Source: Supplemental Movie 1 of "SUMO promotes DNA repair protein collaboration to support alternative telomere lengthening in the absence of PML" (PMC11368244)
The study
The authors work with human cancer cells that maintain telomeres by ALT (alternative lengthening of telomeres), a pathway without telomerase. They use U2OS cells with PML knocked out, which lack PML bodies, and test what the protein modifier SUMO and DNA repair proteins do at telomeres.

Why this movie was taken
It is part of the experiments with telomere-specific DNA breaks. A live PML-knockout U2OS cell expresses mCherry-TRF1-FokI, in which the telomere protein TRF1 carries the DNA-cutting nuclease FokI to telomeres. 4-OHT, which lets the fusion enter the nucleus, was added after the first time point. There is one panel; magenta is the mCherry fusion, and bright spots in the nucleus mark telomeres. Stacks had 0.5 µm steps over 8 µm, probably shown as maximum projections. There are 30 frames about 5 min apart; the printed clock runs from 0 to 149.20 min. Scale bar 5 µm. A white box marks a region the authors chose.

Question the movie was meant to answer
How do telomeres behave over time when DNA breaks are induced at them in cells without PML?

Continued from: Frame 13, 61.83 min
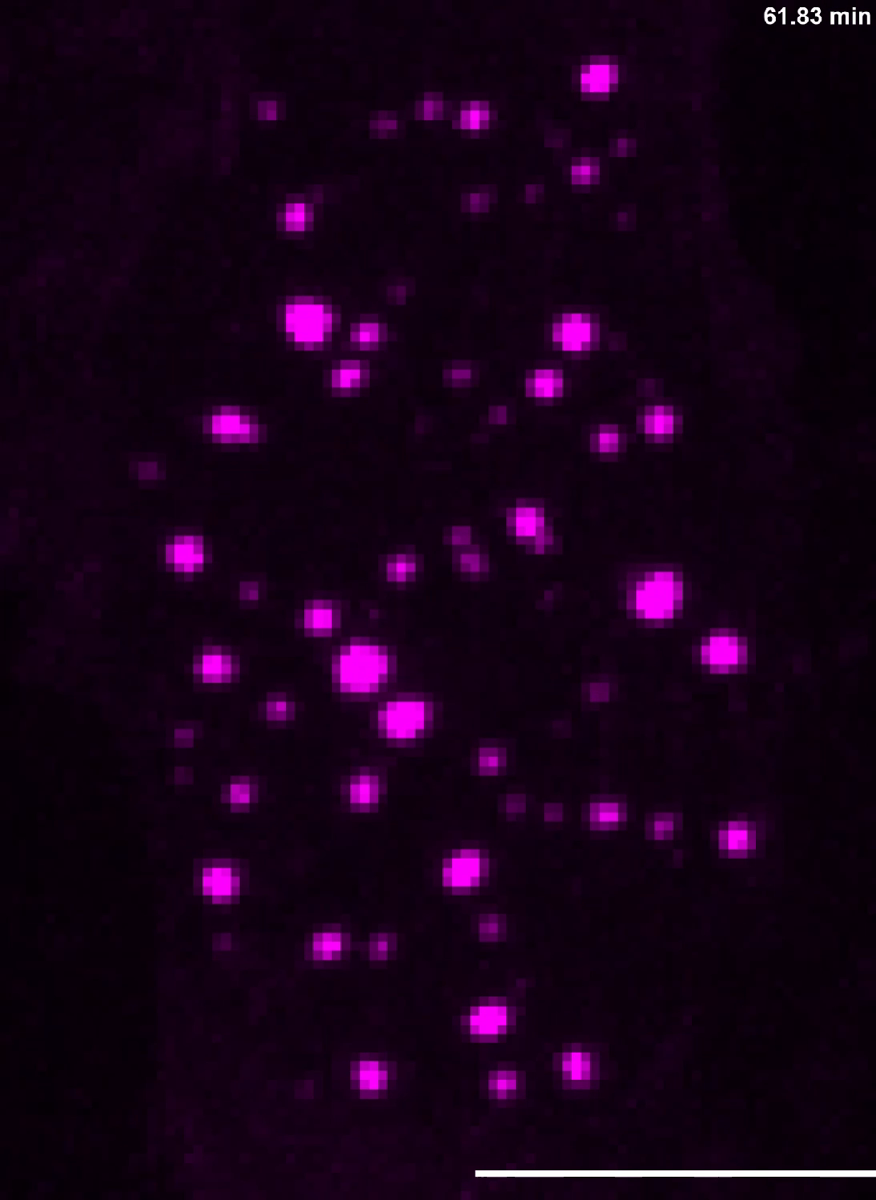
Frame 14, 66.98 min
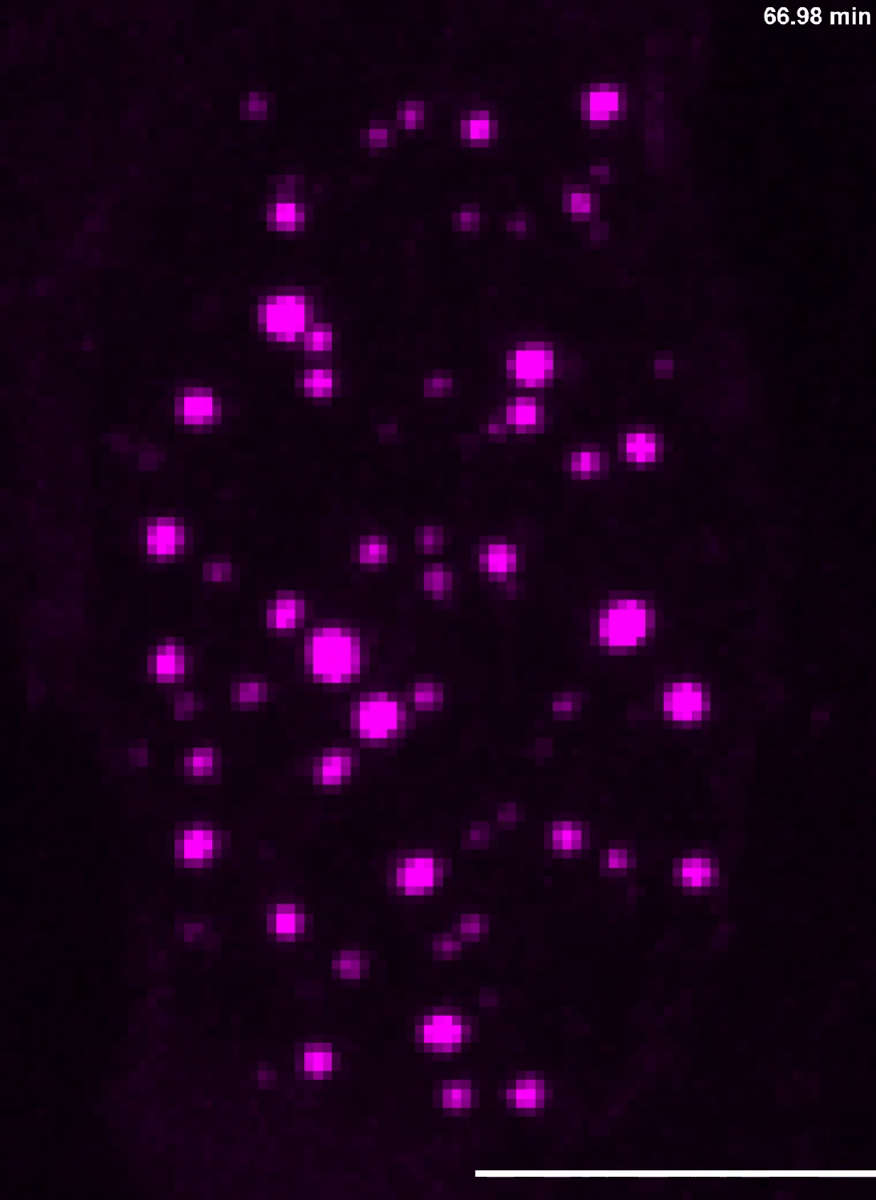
The telomeres keep testing contacts, and some of the joins from the last interval already fail. One dim lower focus resolves into two about 0.4 µm apart, so I called that join too early. The mid-nuclear pair that had closed to 0.35 µm opens again to about 0.55 µm. The joined focus at the nuclear edge that had stretched becomes compact, which restores some support for a lasting association there. The oval focus near the opposite edge also stays intact.

New approaches occur mainly beside large foci. A small upper telomere closes from about 0.75 to 0.5 µm and touches a large one. Another small telomere appears about 0.65 µm from the largest focus's bright neighbour; it probably came from just below, where a similar focus has vanished, although release from a nearby cluster is possible.

The nucleus rotates clockwise, but these spacings change independently. Mobile telomeres held by only some contacts still fit, with no requirement for PML; most remain separate.

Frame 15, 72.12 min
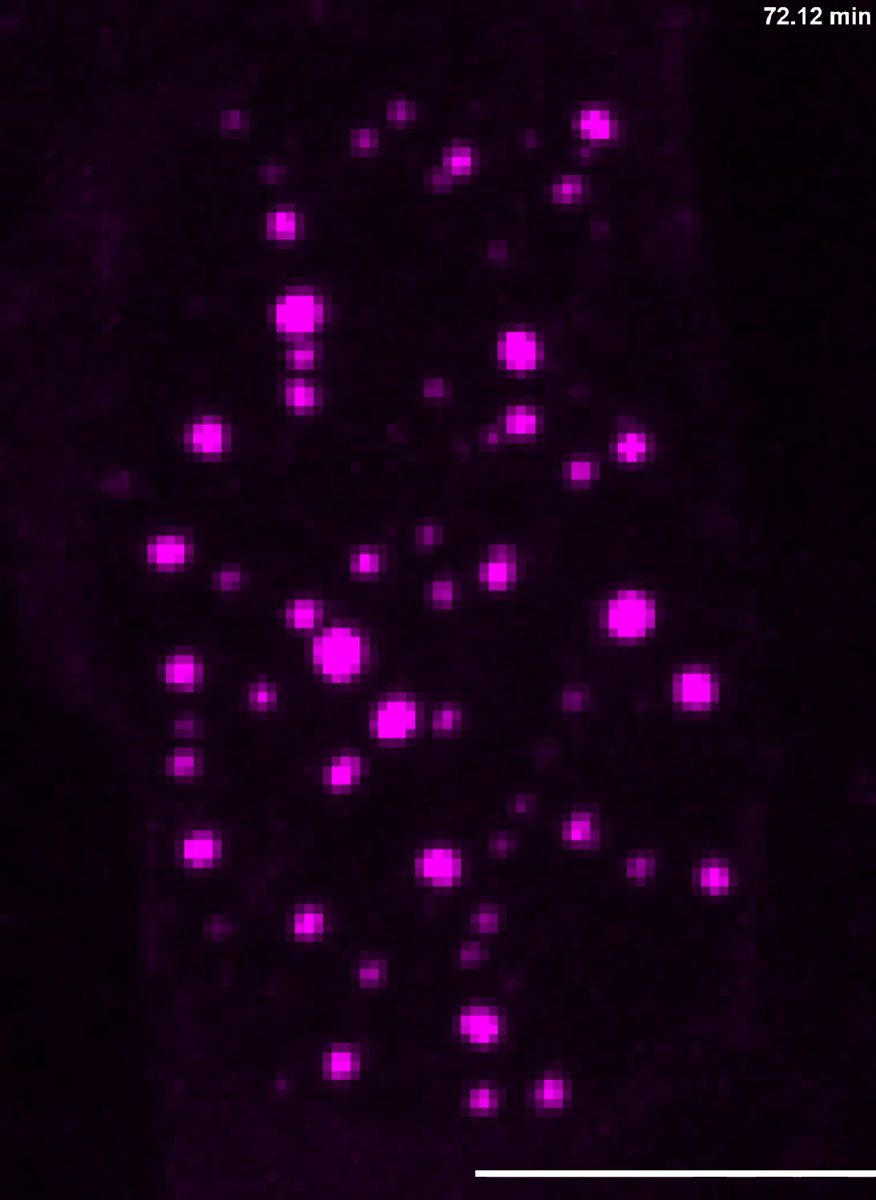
The telomeres mostly exchange or loosen contacts here, and the few close partnerships that persist do so while swinging. The small upper telomere that had just touched a large focus stays about 0.5 µm away but moves around it, and another keeps about 0.65 µm from the largest focus's bright neighbour. This could mean flexible tethering, or simply shared motion in nearby chromatin.

A small telomere near one edge switches sides, leaving one neighbour (about 0.55 to 0.7 µm) and approaching the next (about 0.75 to 0.45 µm). Other pairs open: two bright upper foci from 0.65 to 0.9 µm, and the mid-nuclear pair from 0.55 to 0.7 µm. A dim companion appears against a bright upper focus, perhaps a nearby telomere arriving or one rising from depth.

The nucleus now rotates anticlockwise, but rotation in the plane alone would preserve spacings. No new fusion is convincing; damaged telomeres remain mobile without PML, yet proximity seldom becomes merging.

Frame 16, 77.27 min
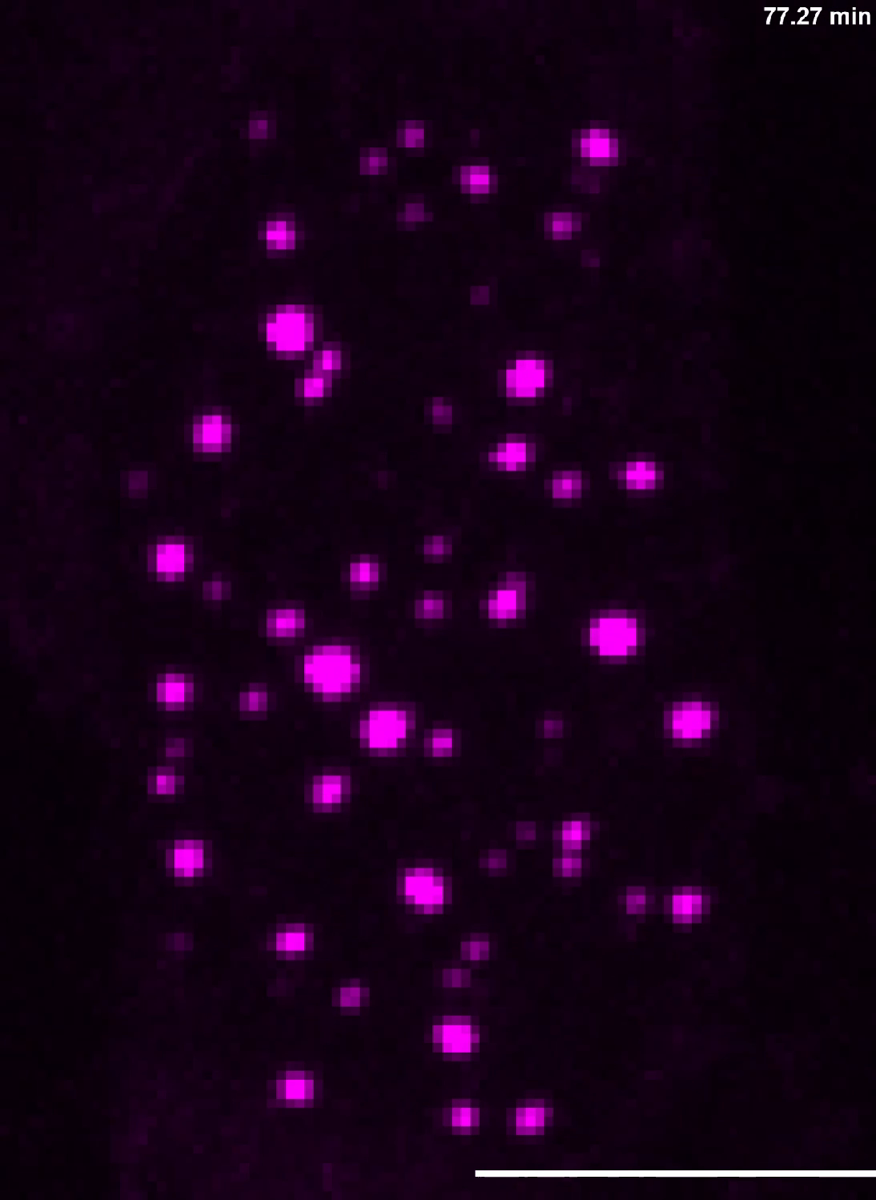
The telomeres form one small local gathering while other contacts come apart. The small upper telomere still stays about 0.55–0.6 µm from its large partner as it swings around it. A third telomere also closes in, from about 1.0 to 0.75 µm from the large focus and from 0.5 to 0.4 µm from the small one. This strengthens the case for flexible tethering, although the three foci remain resolved.

In the right half, a dim companion is probably absorbed into its brighter neighbour, leaving a lopsided focus. A nearby telomere changes partner, leaving one neighbour (about 0.7 to 0.95 µm) and approaching that focus (0.95 to 0.75 µm). An edge pair lower down also closes from 0.95 to 0.65 µm. Elsewhere, the dim companion of a bright upper focus has apparently left, and a lower focus gains a second lobe, either splitting or uncovering a hidden neighbour.

The nucleus turns clockwise again, which cannot alone cause these opposing changes. Chance contact with selective retention, possibly by repair proteins, still fits without PML.

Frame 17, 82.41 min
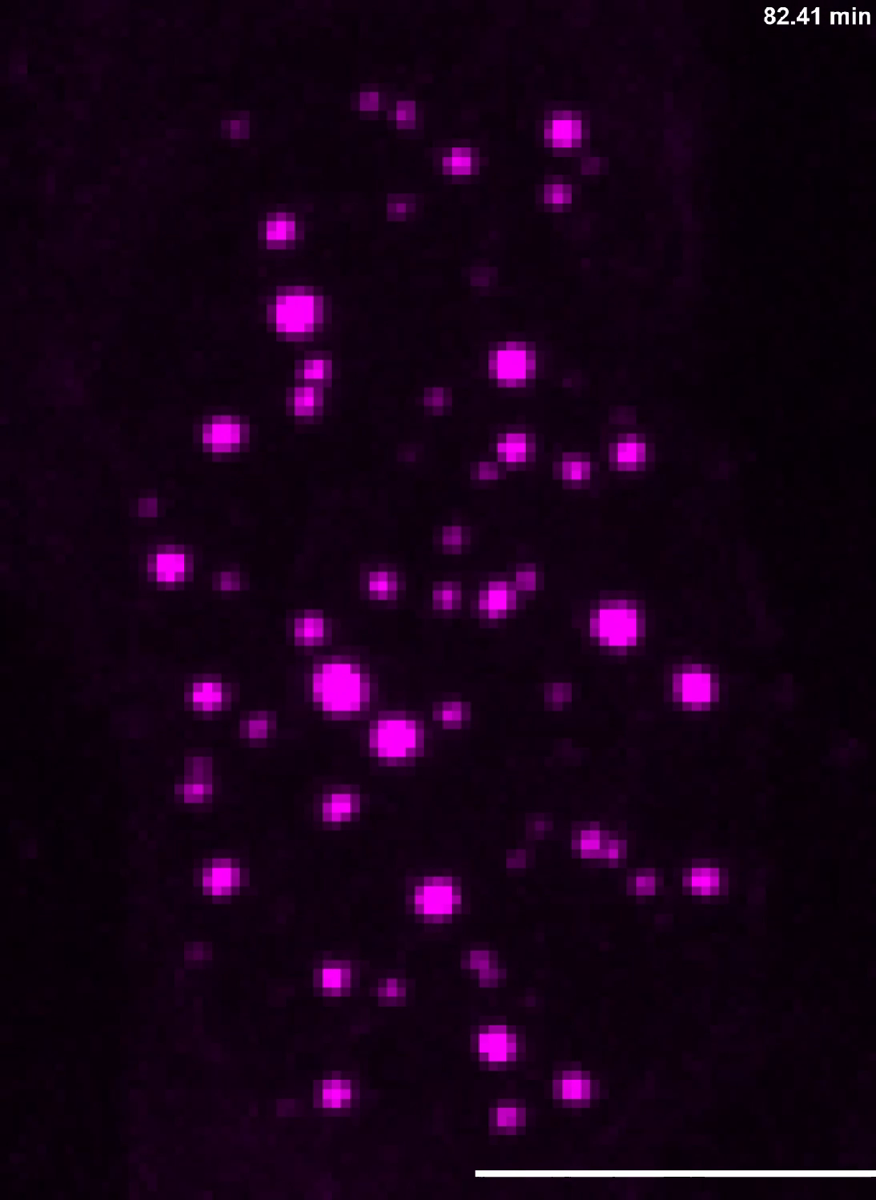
Telomeres pair locally in several places, while the proposed three-member gathering comes apart. The two small upper telomeres stay about 0.4 µm apart but leave their large partner together (from about 0.6 and 0.75 to 0.75 and 1.1 µm). They may be linked to each other or share nearby chromatin; tight tethering to the large focus now looks less likely.

In the lower right, a close pair swings through a large angle while staying joined (about 0.4 to 0.3 µm), and a third telomere approaches it (about 0.95 to 0.55 µm). Two dim lower foci and a pair near the opposite edge also become joined, elongated foci.

Contacts still reverse: the dim companion I called probably absorbed reappears about 0.45 µm from its partner, so that was probably overlap or brief contact. A mid-nuclear focus also resolves into two. The nucleus turns anticlockwise, but rotation in the plane cannot change these spacings. Mobile, damaged ends with transient or flexible links still fit, without PML.

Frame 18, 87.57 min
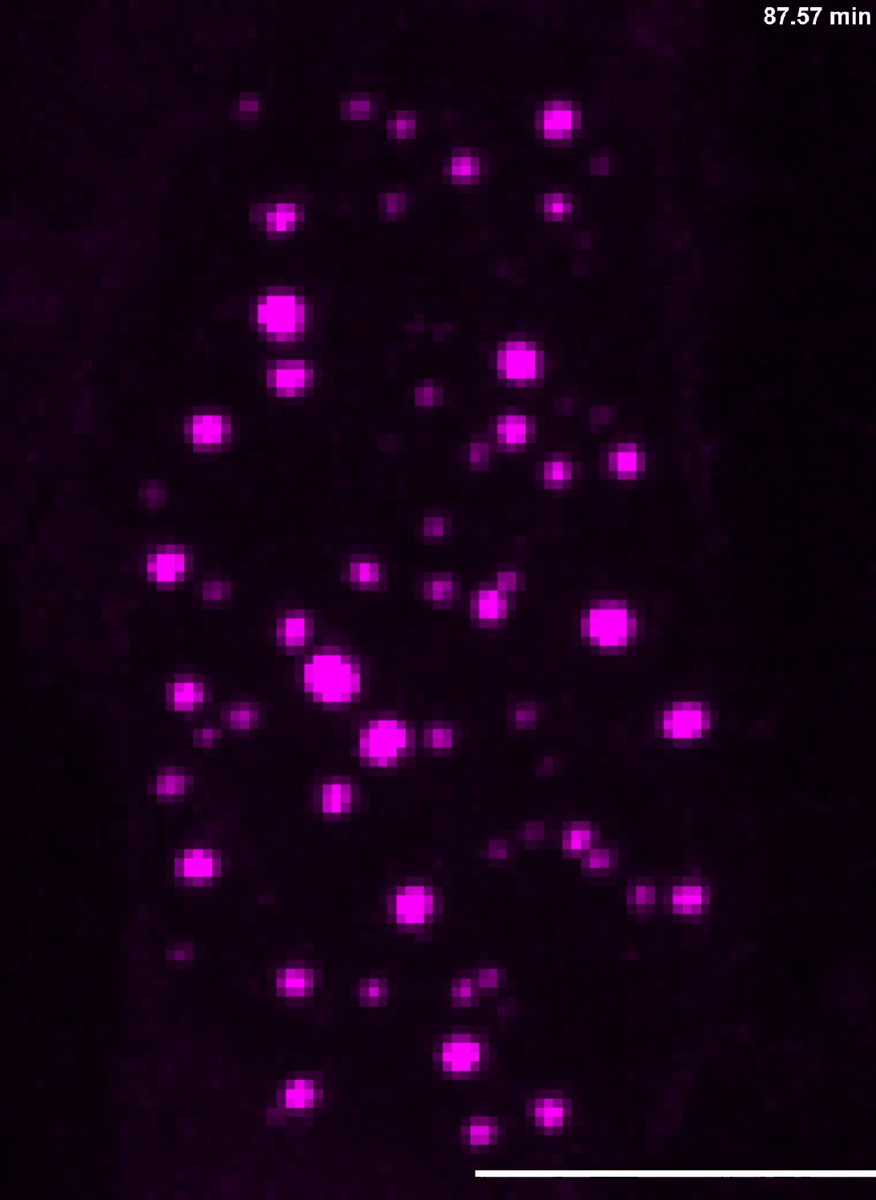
The telomeres gain one convincing new contact while several loose links swing or break. In the upper nucleus, the two small telomeres that stayed about 0.4 µm apart become one brighter focus, still about 0.8 µm from their large partner. Their repeated travel together makes association more likely than chance overlap, and again suggests they were linked to each other rather than tightly to the large focus, although alignment in depth remains possible.

In the lower right, the close pair keeps about 0.35 µm spacing while turning, but the third telomere changes partner, leaving the pair (about 0.55 to 0.7 µm) and approaching its edge neighbour (0.75 to 0.6 µm). Both joins suggested last time loosen: the dim lower focus resolves into two, and the focus near the opposite edge loses its second lobe, probably to a faint telomere now about 0.75 µm away.

The nucleus turns clockwise again, but these opposing changes are local. Most contacts are still brief; a few may be stabilised by repair without PML.

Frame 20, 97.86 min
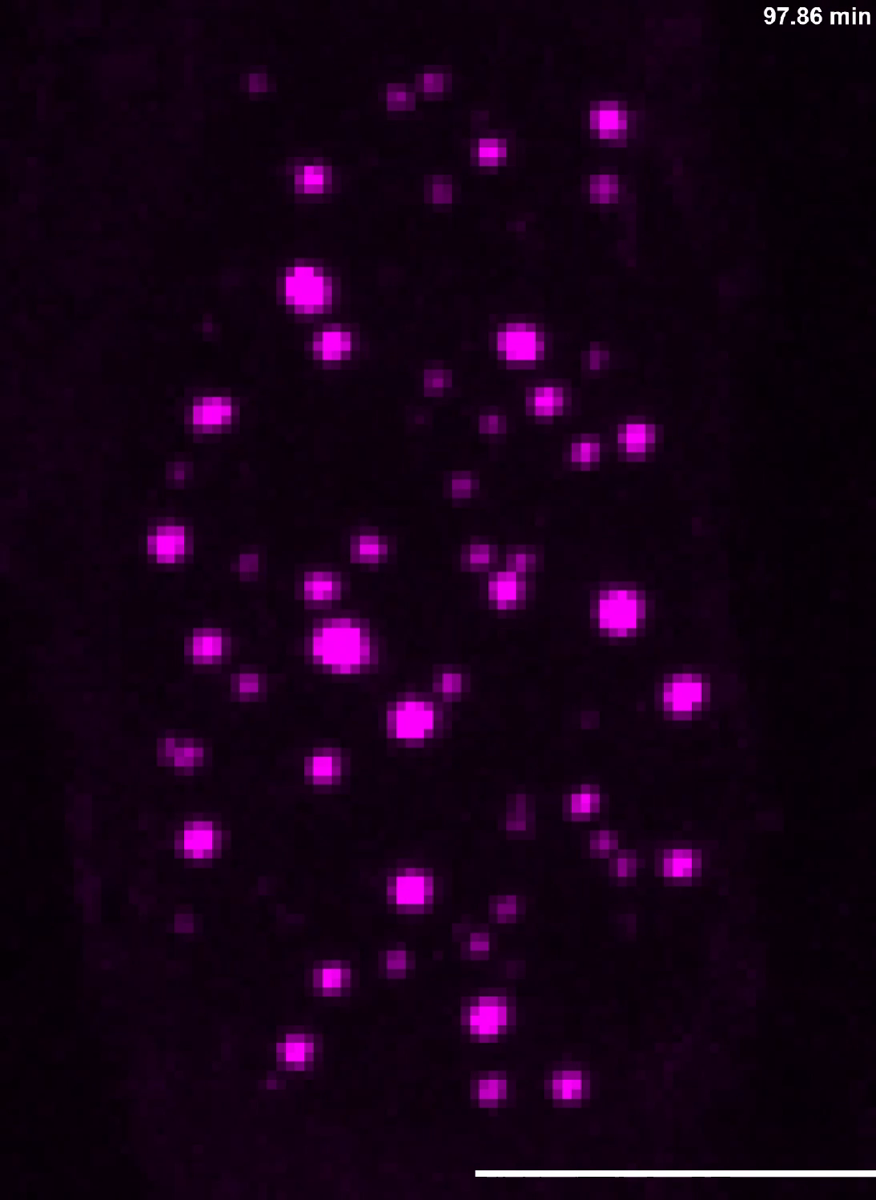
The telomeres keep returning to the same neighbours, so some ends may be loosely linked or confined to shared chromatin rather than firmly joined. Near one edge, the faint telomere that had moved about 0.75 µm from its former partner comes back to 0.35 µm by 92 min, then forms an elongated focus with it. In mid-nucleus, a dim companion swings out (0.4 to 0.8 µm) and returns to 0.4 µm, while a third closes to 0.55 µm, forming a loose trio.

The lower-right pair, steady for two intervals, opens to 0.85 µm; its small member ends about 0.4 µm from the third telomere, so that link was weaker than it looked. The largest focus and its bright neighbour part further (1.05 to 1.3 µm), arguing against stable association.

The joined upper focus stays single, which supports retention. These opposing changes exceed the nucleus's modest drift and deformation. Repair-linked tethering without PML remains possible, but confined diffusion could also explain the returns.

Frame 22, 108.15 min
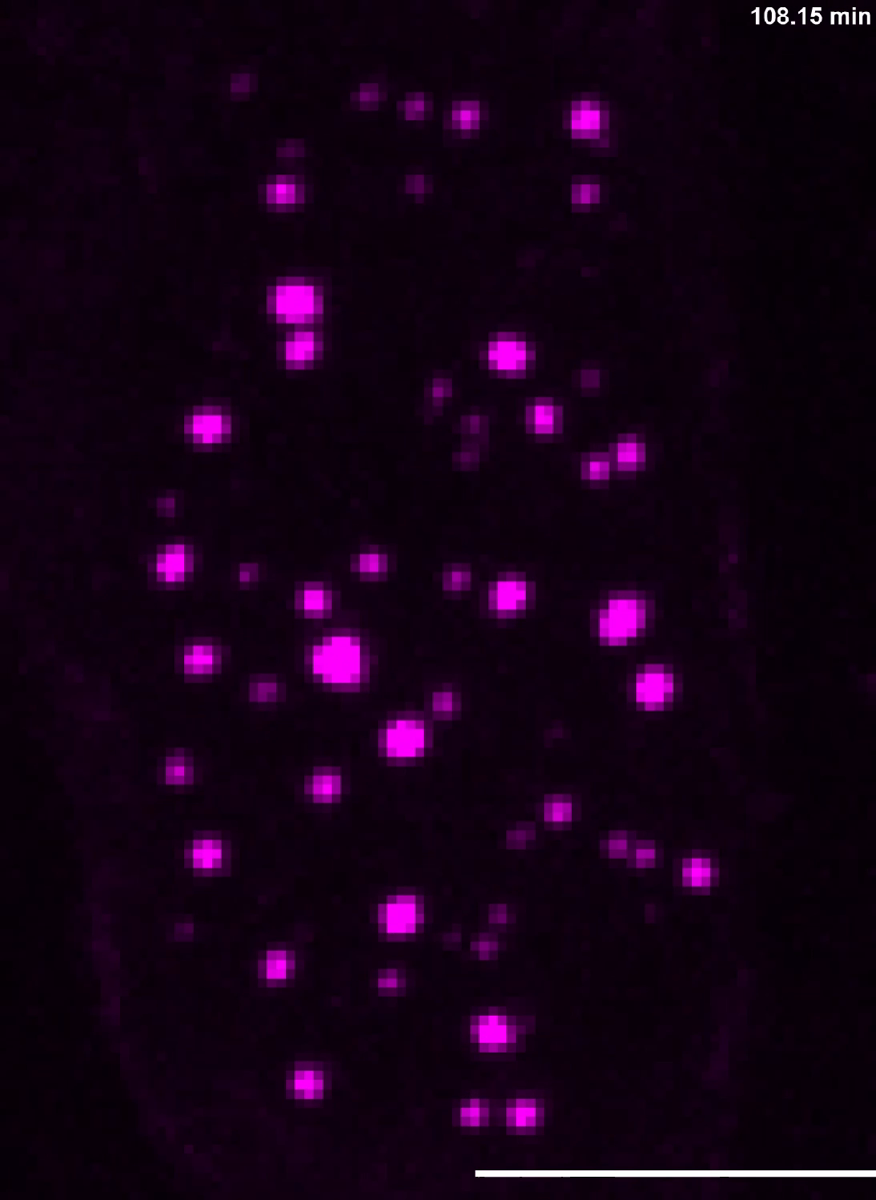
The telomeres make mostly approaches over these 10 min, but these bring them close without clear merging. Two large foci near one nuclear edge close steadily (about 1.3 to 1.1 to 0.95 µm), and a bottom pair closes from 1.0 to 0.7 µm and stays there. Elsewhere, two lower telomeres part from about 1.0 to 1.5 µm, so general compression cannot explain the approaches.

Contact does not guarantee retention: two bright upper foci close from about 0.8 to 0.5 µm, then separate to 0.9 µm. The mid-nuclear trio disperses; one dim member moves out to 0.7 µm and is then lost from view, perhaps rejoining its bright partner or leaving the detectable depth.

The companion of the largest focus's bright neighbour swings out (0.65 to 0.9 µm) and returns, again fitting a loose link or confinement. The elongated edge focus becomes compact, and the new lower-right pair stays within 0.4 µm. Repair may hold a few such contacts without PML; most ends remain separate.

